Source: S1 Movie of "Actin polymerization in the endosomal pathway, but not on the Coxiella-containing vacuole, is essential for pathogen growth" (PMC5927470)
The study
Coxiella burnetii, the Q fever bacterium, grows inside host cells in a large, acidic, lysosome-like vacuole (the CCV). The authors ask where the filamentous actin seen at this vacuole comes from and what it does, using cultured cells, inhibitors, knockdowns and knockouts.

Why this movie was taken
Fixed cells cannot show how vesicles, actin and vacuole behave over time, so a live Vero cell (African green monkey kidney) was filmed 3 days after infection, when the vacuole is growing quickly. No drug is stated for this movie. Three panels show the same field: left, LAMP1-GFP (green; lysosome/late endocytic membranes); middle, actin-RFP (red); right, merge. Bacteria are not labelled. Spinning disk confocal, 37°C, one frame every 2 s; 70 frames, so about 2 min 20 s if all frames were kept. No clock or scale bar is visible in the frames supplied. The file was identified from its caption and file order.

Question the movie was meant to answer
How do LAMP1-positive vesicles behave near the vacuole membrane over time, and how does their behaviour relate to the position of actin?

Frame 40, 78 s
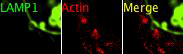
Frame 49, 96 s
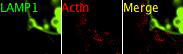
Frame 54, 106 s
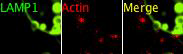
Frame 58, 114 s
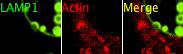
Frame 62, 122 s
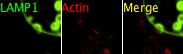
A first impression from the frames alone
The vesicle may be engulfed into the vacuole as an inward bud, rather than fused. Seen: from 74 s the contact is a bright plate. From about 86 s it bows into the lumen as an arc around a dark interior. The cytoplasmic side stays dim and flattens, and a closed or nearly closed ring still lies on the luminal side of a smooth contour at 118 to 138 s. No opening is resolved. Ordinary fusion would flatten the vesicle outward into the wall, but here the membrane between the two lumens is the part that bulges inward. Inference: the vacuole wall could wrap a whole lysosome-like vesicle, as in microautophagy, which would give a doubled and therefore brighter membrane only on the luminal side. Slow fusion through a narrow pore remains possible, and the movie stops before the outcome.

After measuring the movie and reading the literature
One vesicle sinks into the vacuole's wall
In the one event filmed, a vesicle touching the wall of the Q fever bacterium's vacuole sinks into that wall over about 45 seconds, with a bright shared membrane bulging into the vacuole; what happens to it next, and whether it opens, is sheared off or is swallowed, is not shown.

What cannot be decided comes first. This is one vesicle in one cell (1 of 1 events), in one plane of a small compressed movie. Content mixing, a pore or neck, and the final outcome are not recorded, and the only other movie is far too slow to show a repeat.

Coxiella grows in a vacuole that enlarges by fusing with late endosomes and lysosomes. The first reader saw a docked vesicle whose contact with the vacuole bulged inward, and suggested it might be swallowed whole.

The odd shape is real. Until 70 s a dim ring rests outside the vacuole. At 74 s a bright plate appears at the contact, and the ratio of contact side to cytoplasmic side rises from about 1 to about 3. The plate bows into the lumen, by 2-3 pixels at 118-120 s, while the vesicle centre moves from about 7 pixels outside the fitted wall to the wall line. In frames 55, 56, 60 and 61 a ring with a dark interior is clear, bright on the luminal side and dim on the other.

Two details differ from the description. At its deepest the ring straddles the wall instead of lying inside. From about 122 s its dark centre is lost and its two faces appear closer, 6.1 to 3.9 pixels. I first took this as flattening, which would count against engulfment. A further test does not bear that out: the bright arc keeps nearly the same thickness and length, and its edge tends to blur while the wall stays sharp. The vesicle may simply be leaving the focal plane.

The claim that ordinary fusion must flatten outward is weak. Docked yeast vacuoles share a doubled boundary membrane that is internalised on fusion, and in mammalian cryo-tomograms the shared membrane of hemifused vesicles bulges into the larger partner. But true engulfment of small vesicles by mammalian lysosomes has also been filmed. Brightness cannot settle it: bright bodies touch this site and vesicle-free wall patches are equally bright.

The paper shows the first half of this event in Fig 2A and calls it fusion. Its last panel matches our 96 s frame, with the lens still present. S3 and S21 add nothing on this shape.

My reading is a slow docked or partly fused lens, about 55%; whole-vesicle engulfment is about 15%. What is seen is a vesicle sinking into a wall behind a bright, inward-bowed contact. Two membranes, fusion and delivery are inferred.

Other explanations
Whole-vesicle engulfment (microautophagy-like), 15%. For: inward arc, dim outer face, progressive sinking; live mammalian lysosomes do take in vesicle clusters directly; the arc does not spread into the wall. Against: half in and half out at its deepest, no neck, no released body in the 138 s filmed.

Extended hemifusion lens ('hemifusome'), 10%. For: lens bulging into the larger vesicle, closed outer face. Against: a single-bilayer diaphragm should not be 2-3 times brighter in a transmembrane marker (inference).

Bright luminal body spread on the wall behind the vesicle, 12%. For: the plate appears just after a bright body touched the site in frames 36-37; vesicle-free patches reach 194-255. Against: the arc stays with the vesicle about 60 s and follows a dark interior; summed signal needs no extra source, though too roughly to exclude one.

Vesicle tilt or movement out of plane accounting for the whole sequence, 8%. It is a live explanation for the last 10-16 s in particular. Against it for the earlier bow: gradual change over more than 20 frames with a sharp wall. Consecutive frames all differ, so repeated frames do not explain it.

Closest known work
PMC6299085 (opened, passages), nearest: yeast vacuoles fuse at a ring around the contact, and the doubled boundary membrane is internalised as an intralumenal fragment. Same: bright shared membrane between lysosome-like organelles. Differs: yeast, completed internalisation, fusion proteins tested.

PMC12085569 (opened, passages): cryo-tomography of hemifused vesicles in four mammalian cell lines; the diaphragm bulges into the larger vesicle, with proposed inward budding. Same: lens geometry. Differs: under 400 nm, static, single bilayer.

PMC10014584 (opened, passages): live imaging every 0.4 s of STING vesicle clusters moving into LAMP1 compartments, with electron microscopy of the enclosing membrane and ESCRT dependence. Same: vesicles taken in whole by a lysosome. Differs: small recycling-endosome vesicles (60-130 nm), not a LAMP1 vesicle; outcome shown.

PMC10702834 (abstract only): microautophagic repair of lysosomal membrane. PMC4958265 (abstract only): autophagosome fusion with the Coxiella vacuole.

Left as new: only the shape sequence of one docked LAMP1 vesicle at a Coxiella vacuole, beyond what Fig 2A shows.

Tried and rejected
Automatic ring tracking lost the vesicle after frame 42; replaced by hand-seeded centres and fitted flanks. The a check axis ended at -9 px, so outer edges before about frame 38 are not used; fits in frames 54-58 had residuals of 0.5-1.0 px, against 0.2 in frames 60-61. Late thinning as proof of flattening: rejected after a check, because arc thickness and length barely change and the lens edge tends to blur while the wall edge does not. Summed signal as a test for added membrane: inconclusive, and wall values in frames 34, 63, 66 and 67 were contaminated. Arc brightness as proof of a double membrane: rejected, vesicle-free patches are as bright. Full width before contact: unreliable. S2 as control: too slow. The first version rated the engulfment reading 'not supported'; changed to 'cannot tell' because the late thinning used against it is ambiguous.

